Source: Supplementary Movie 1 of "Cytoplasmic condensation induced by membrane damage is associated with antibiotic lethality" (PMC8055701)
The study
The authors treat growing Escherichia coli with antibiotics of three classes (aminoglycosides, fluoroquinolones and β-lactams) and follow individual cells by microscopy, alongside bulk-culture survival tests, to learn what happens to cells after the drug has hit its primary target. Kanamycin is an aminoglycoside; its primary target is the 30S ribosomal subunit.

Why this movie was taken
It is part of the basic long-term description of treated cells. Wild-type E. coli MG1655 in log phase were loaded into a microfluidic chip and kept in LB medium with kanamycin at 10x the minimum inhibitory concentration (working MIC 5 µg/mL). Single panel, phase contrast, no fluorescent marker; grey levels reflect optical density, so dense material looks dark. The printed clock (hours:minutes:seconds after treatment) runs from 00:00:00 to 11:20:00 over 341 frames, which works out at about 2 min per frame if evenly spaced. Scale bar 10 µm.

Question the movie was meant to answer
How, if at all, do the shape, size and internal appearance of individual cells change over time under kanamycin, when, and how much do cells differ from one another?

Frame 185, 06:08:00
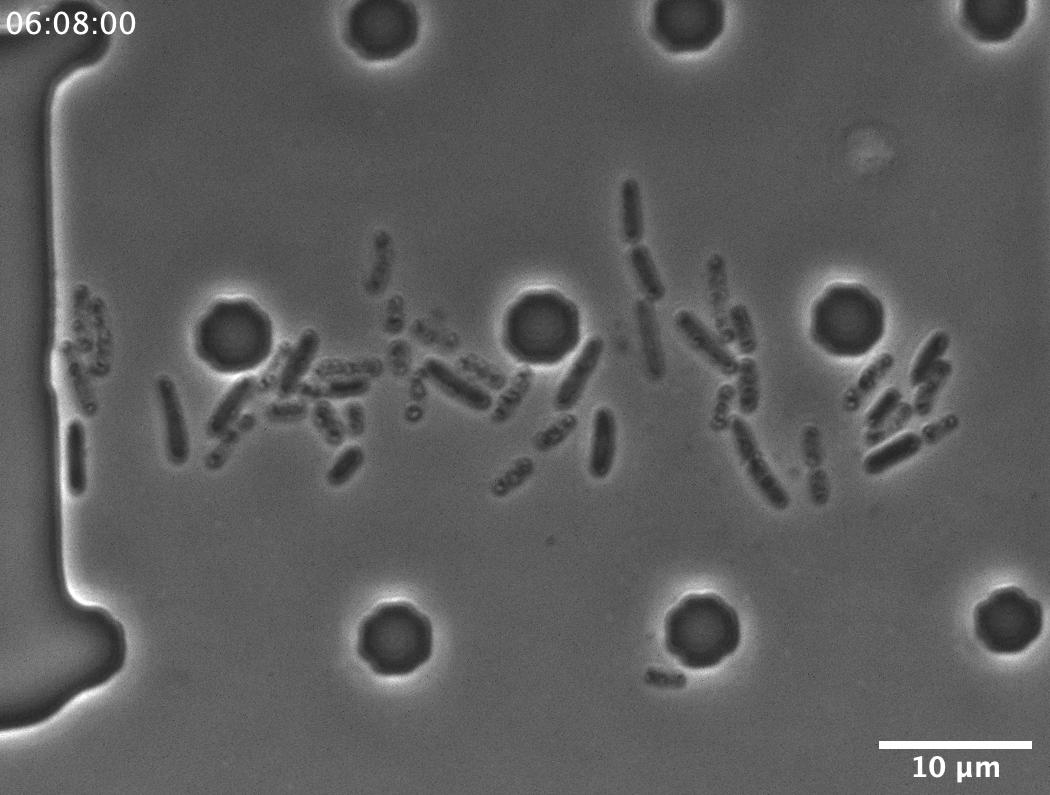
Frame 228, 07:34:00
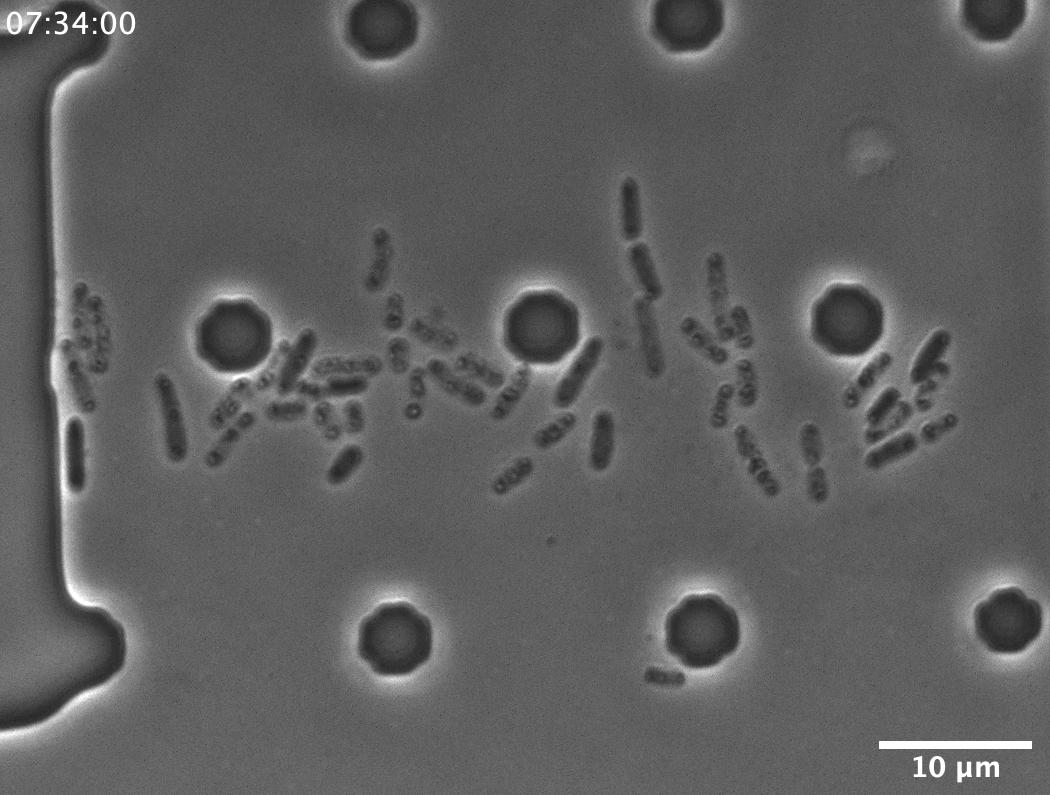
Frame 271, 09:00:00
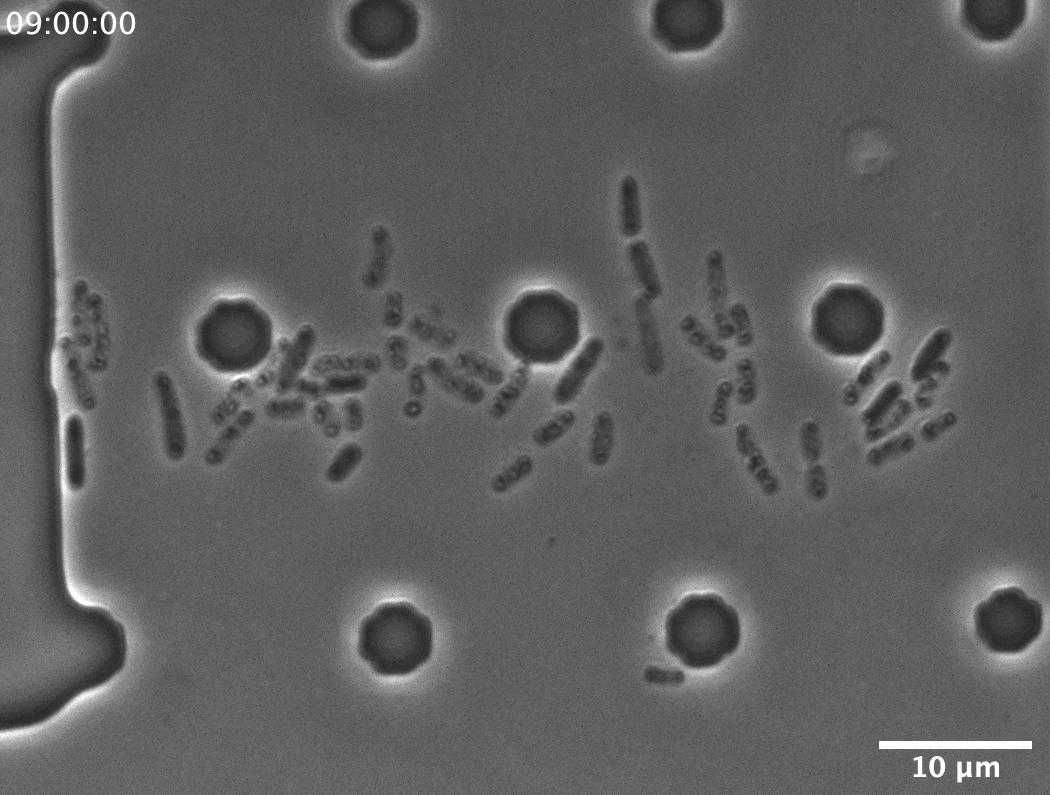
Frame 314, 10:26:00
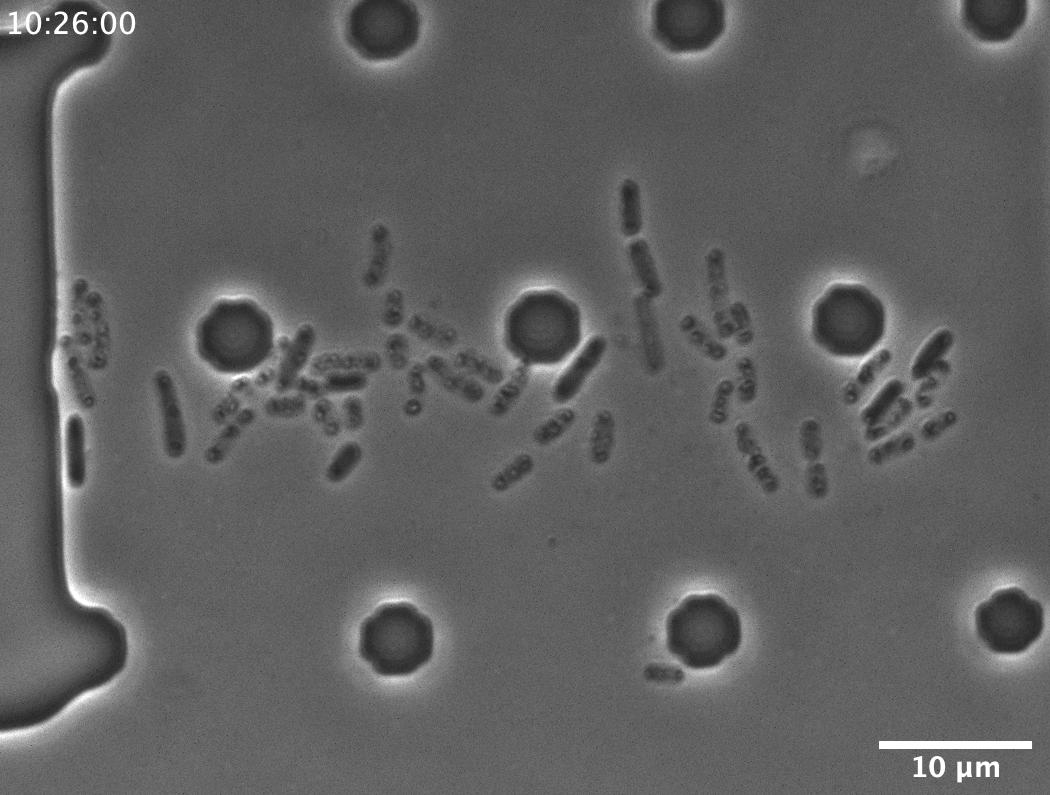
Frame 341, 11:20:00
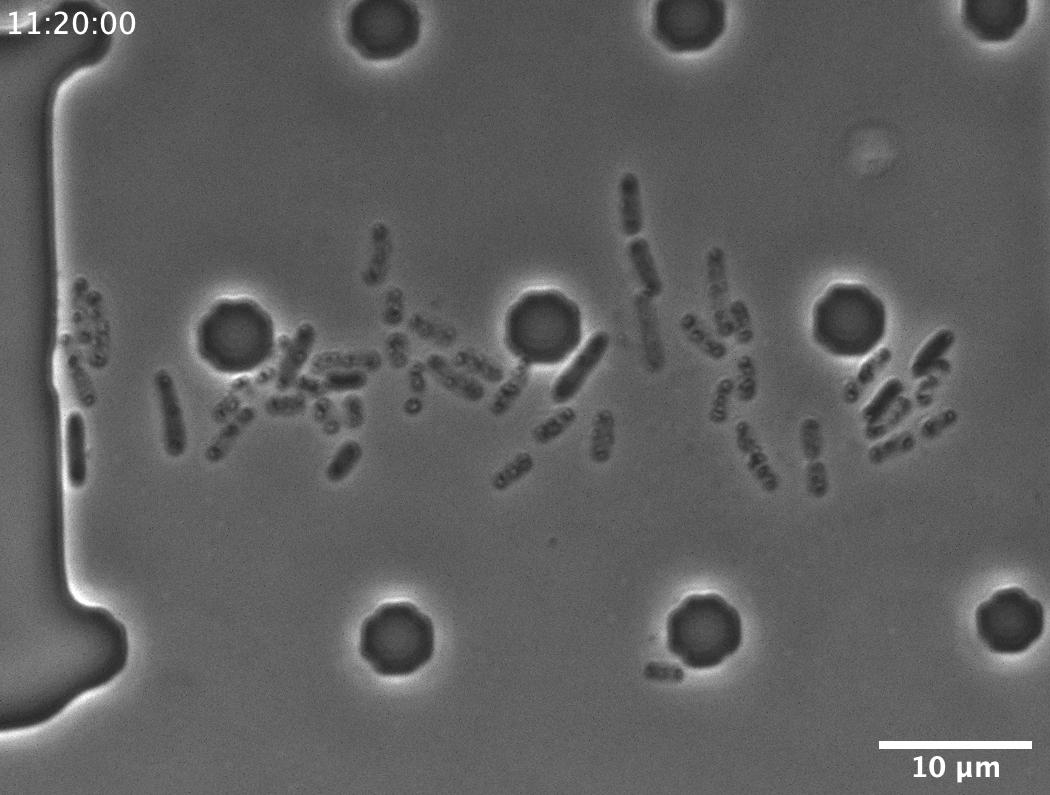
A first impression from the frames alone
Slow shortening, then a single-step lengthening of about 9%, followed by paling in a long-stalled cell. Seen: after about 7% slow shortening without paling (9:00-10:26), the free end jumps outward between 11:10 and 11:12, returning the rod to roughly its 09:00 length, and the middle stays darker than the ends as it pales over 8 minutes. Known: growth cannot add this length in 2 minutes. Inference: sudden water uptake, perhaps after loss of ion control, with wall stretch and leakage following. The sequence (shrink, re-swell, pale) differs from the usual shrink-and-empty path and may be a second mode of failure, ended by swelling.

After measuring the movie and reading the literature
Some dying bacteria lengthen as they fade
In one kanamycin movie, 4 of 14 fading E. coli bodies that were followed lengthened by about 5-11% within one to three 2-minute frames, just as they began to lose their dark contents; why they did so was not tested.

The observation is mostly real; its cause is untested. The upper rod of the open-medium pair shortened by about 7% over two hours without paling, then lengthened by 8-11% between two consecutive frames, 11:10 and 11:12. Pillar position and sharpness did not change. Two details were wrong: the rod did not widen, and its middle became the palest part.

The event is not unique, but it is not the rule. Of 14 hand-picked bodies that clearly paled, 4 lengthened in a step as paling began, at frames 152, 159-161, 172 and 337. Mean contrast fell while integrated contrast held level or rose slightly. Ten did not, and one of those shortened instead. In Movie 4, one cell among 33 tracks that pale shows the sequence clearly. The doublet and the Movie 4 cell then banded and shrank in the ordinary way. This argues against a second mode of death and for an opening phase seen in a minority of cells.

Lengthening with apparent dilution would fit sudden water entry, or a wall giving way under remaining turgor. Nothing here measures water, ions or dry mass. The main rival is posture, a rod lifting slowly and then dropping flat. Free-end width, blur and halo fit that, while a second sharpness measure does not, so the focus test is inconclusive. Cells in this chip do rock by several per cent without paling, and one Movie 4 candidate was a lifted end. Posture does not easily explain lasting paling that starts with the step in four bodies at different times. An automatic test could not settle the three sibling events, because touching bodies defeated it. I put true elongation at 55% for the named rod.

The source paper reports length oscillations before condensation under kanamycin, called swell-burst cycles, and plots only falling length and volume once condensation starts. Fig. 1, Supplementary Fig. 3 and 4 and a search of the peer review file add no such step. The nearest outside result opened is a 5-10% thickening of E. coli just before inner-membrane permeation under complement (PMC11612287). What remains new is small: a length step at paling onset under kanamycin, in five bodies in two movies. Faster imaging with a focus series, a permeability dye and dry-mass measurement would decide it.

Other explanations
1. Posture: the rod tilts slowly, then drops flat (about 35% for the named rod, about 20% for the group). For: a 22 degree tilt is enough; while shortening, the free end widened (13.0 to 14.1 px), its edge spread grew slightly (8.3 to 8.5-8.7 px) and its halo fell from about 20 to 16, all reversing at the step; a rocking cell, x604,y448, changes length by 4-7% with contrast changed by only 0-2%; Movie 4 frame 66 is plainly a lifted end. Against: a second sharpness measure disagrees, the free-end edge slope falling at the step, 11.0 to 7.3, partly because the cell pales, so the focus test is inconclusive; tilt does not predict lasting paling from the step onward in four bodies, nor both ends of a bent doublet moving out.
2. Whole-field focus, drift or splice (<3%): checks.
3. Threshold effect of paling (<5%): paling would shorten the outline; the raw free end moves.
4. Release by a neighbour (about 5%): outer end is free, lower neighbour still.
5. Swell-burst oscillation, as the authors read their traces (not exclusive): about 20 min period before condensation, unlike one step after about 2 h of slow shortening.

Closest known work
PMC8055701 (source, opened): same cells and drug; length oscillation before condensation and shrinkage after; no single lengthening step at paling onset found. PMC11612287 (opened) is the nearest outside paper: complement-treated E. coli enlarge 5-10% in height (diameter) just before inner-membrane permeation, ascribed to turgor on a weakened envelope. Same: size of the change and its place just before permeation. Different: complement, thickness, gradual; not seen with melittin. What is left as new: a length-only step within 2-6 min under kanamycin, at paling onset, in 4 of 14 bodies here and 1 cell in Movie 4. PMC6743016, PMC4593029, PMC8055967 (not opened, snippets only): hypoionic shock and aminoglycoside killing; no size step in the snippets. Three literature searches only.

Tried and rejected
Global drift, focus and splice: rejected (a check failed to run). First edge tracker gave absurd lengths for the top rod and parts of B, C, J and K; only smooth stretches are used. Tracked detector: the named step is its largest genuine one, but it also finds many 3-9% steps of both signs without paling, so a step alone proves nothing (a +32% event at frame 138 looks like merging objects). Boxed detector on 16 bodies: usable in only 96 of 276 frames for the named rod, 112 for C, 2 for J, and blank around the doublet's step, so it neither confirms nor refutes the four events; among bodies it could follow, most steps are shortenings. A weak extra candidate, x345,y467 near frame 164 (+4%, contrast -3%), is a recovery from a dip and is not counted; its +9.7% kymograph step at frame 89 has no paling and looks like rotation off the line. Contrary cases: x650,y340 drops about 9% as it pales; x895,y460 loses 5% at frame 165; a rod beside the first pillar shortens and darkens at about frame 330 and reverses near 340. Movie 4: frame 134 holds, frame 66 is a lifted end, frame 132 is an intact cell later washed away.

